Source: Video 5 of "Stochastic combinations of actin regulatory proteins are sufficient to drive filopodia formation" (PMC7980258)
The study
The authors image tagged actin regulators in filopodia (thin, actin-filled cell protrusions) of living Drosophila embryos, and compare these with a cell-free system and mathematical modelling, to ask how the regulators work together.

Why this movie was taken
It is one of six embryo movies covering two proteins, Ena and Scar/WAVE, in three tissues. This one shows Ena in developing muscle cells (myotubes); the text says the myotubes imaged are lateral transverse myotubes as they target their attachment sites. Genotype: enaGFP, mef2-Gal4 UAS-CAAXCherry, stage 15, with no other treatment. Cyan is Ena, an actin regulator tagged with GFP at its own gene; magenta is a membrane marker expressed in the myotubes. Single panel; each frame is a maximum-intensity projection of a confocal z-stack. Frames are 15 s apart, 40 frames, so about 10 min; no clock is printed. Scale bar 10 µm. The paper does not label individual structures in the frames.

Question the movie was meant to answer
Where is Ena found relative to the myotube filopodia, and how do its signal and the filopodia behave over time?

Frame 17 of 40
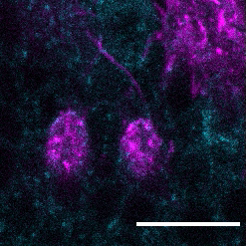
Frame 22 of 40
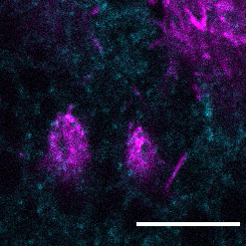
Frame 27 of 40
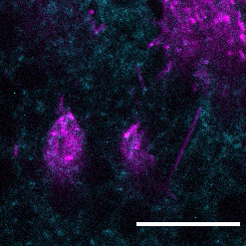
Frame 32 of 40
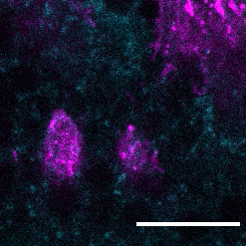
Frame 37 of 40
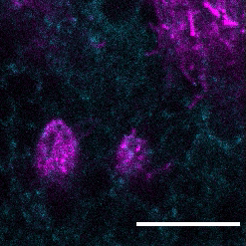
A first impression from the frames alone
A long straight filopodium reaches an Ena-rich strip on another cell, then collapses within about 45 s. Seen: the filopodium lengthens from a nearly fixed base to about 8 µm. Its tip comes up beside the Ena strip around frames 26-27, is already shorter by 28-29, and is gone by 31-32, while the strip stays. Inference: the filopodium may sense the cell carrying the strip and withdraw, or fail to adhere. A search that ends on contact would explain the reversal better than a random switch. Alternatives are reaching an intrinsic length limit, and drift out of the imaged depth, because the base also fades. This is one event in a projection, so contact is not proven.

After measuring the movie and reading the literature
One muscle-cell filopodium grows, reverses and disappears
A single thin protrusion from a fly muscle cell grew to about 8–9 µm, reversed beside an Ena-rich cell border and was gone within about 45 seconds, but with one event in a flattened image nothing shows that touching the border made it withdraw.

Two tests that a contact claim needs cannot be run here: whether tip and strip share a depth, and whether reversal is commoner on contact than without. So cause is untested.

What is seen, in one filopodium of one myotube: a straight shaft beside the right-hand cell advances from 1.2 µm (frame 19) to 8.6 µm (frame 27) from a nearly fixed base. Its tip then overlaps, in projection, a membrane-negative Ena strip: GFP within 1 µm rises from about 21 to 39 and falls back on retreat. It shortens to 7.9 and 6.3 µm and is absent in frame 30; no line at any angle within ±40° rises above the later background. The event is real and ends about 45 s after its peak.

"Collapse" is only partly shown. Losing the last 6.3 µm in one interval would need about 25 µm/min, beyond the fastest step here or the range plotted by the authors. The base fades before the tip, which suggests a local tilt out of the imaged slab. Against a depth explanation, there is no whole-field focus change at that step: body area, sharpness and correlation are ordinary. The last step stays unexplained.

The strip is one arm of a Y-shaped Ena pattern present before and after; a similar Scar-rich pattern appears in Video 6. That these are borders between non-muscle cells is inference.

Contact-triggered withdrawal has one coincidence in its favour: slowing and reversal at maximal overlap. Against it, the tip was near some part of the pattern from frame 22 while still growing (loose threshold); 2 of 2 other short-lived filopodia followed on the same myotube disappeared without reaching the strip; a neighbour's protrusions remain at the strip's upper end (by eye); and 0 of 2 other movies inspected showed a like event, one only in overview.

The source offers an adequate account of the visible steps: 10 of 10 lie within its symmetric myotube velocity range (Fig. 7G), and Fig. 1F prints a grow-then-shrink example without a strip. Richier 2018 reports exponential lengths and integrin-driven suppression at attachment. I found no report of tip-contact withdrawal in these cells, but this movie does not establish one.

Growth along a cell border was tested and not established (9% of random lines match). Verdict: a real, apparently ordinary event; the contact reading is possible but unlikely.

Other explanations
1. Withdrawal triggered by touching the Ena-rich border, about 12%. For: 1 of 1 tip seen to overlap the mid-strip reversed within 15–30 s. Against: the tip was near the same pattern from frame 22 and kept growing (loose threshold); protrusions from the upper-right myotube remain at the strip's upper end from about frame 29 to 40 (by eye; another cell, may respond differently); in V6 a filopodium stays along a Scar-bright border for more than ten frames.
2. Mainly optical loss (the whole retraction is the shaft tilting or sinking), about 10%. For: base fades first, abrupt end. Against: distal brightness is held while the tip moves back 2.3 µm; no whole-field focus jump.
3. Contact with the neighbouring myotube's protrusions, about 4%. Against: a gap of about 1.5–2 µm is visible in frames 27–28.
4. Intrinsic length limit, about 4%. Against: the authors report exponential-like lengths with no preferred length.
Sideways swing out of line was tested and not seen: no line at any angle within ±40° in frame 30.

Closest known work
Nearest: PMC7980258 (source, opened in passages plus Figs 1 and 7): same cells, random growth and shrinkage. What is left as new is only a coincidence in one event between reversal and overlap with an Ena-rich border.
PMC6127725 (Richier 2018, opened in part): same LT myotubes at 15 s; exponential maximal lengths; integrin signalling suppresses filopodia as attachment forms. Differs: population suppression between stages, not single-tip reversal on contact.
PMC7862658 (opened, passages): testis myotubes, contact-dependent filopodial migration, Rho1 activity along retracting free-edge filopodia. Different tissue, not tip-contact-triggered.
PMC11417883 (opened, passages): review; myotubes respond to attractive and repulsive cues such as Slit–Robo. PMC8762229 (opened, passages): filopodia oriented toward attachment sites.
PMC5855093 (abstract only): contact-triggered repulsion in axons, the general kind the first reader's reading would belong to.

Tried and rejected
Component labelling merged the shaft with the myotube halo, so a fixed-axis kymograph was used. Growth along a border: not exceptional against random lines. Automatic tracking of the neighbour's protrusion failed because it picked up the target, so its persistence is judged by eye. Whole-field focus jump and sideways swing as causes of the final disappearance: tested, not supported. The general shrinking of the right body over the movie (30 to 4 µm²) was first taken as evidence of depth loss; it is not, because the area is steady in the frames that matter.

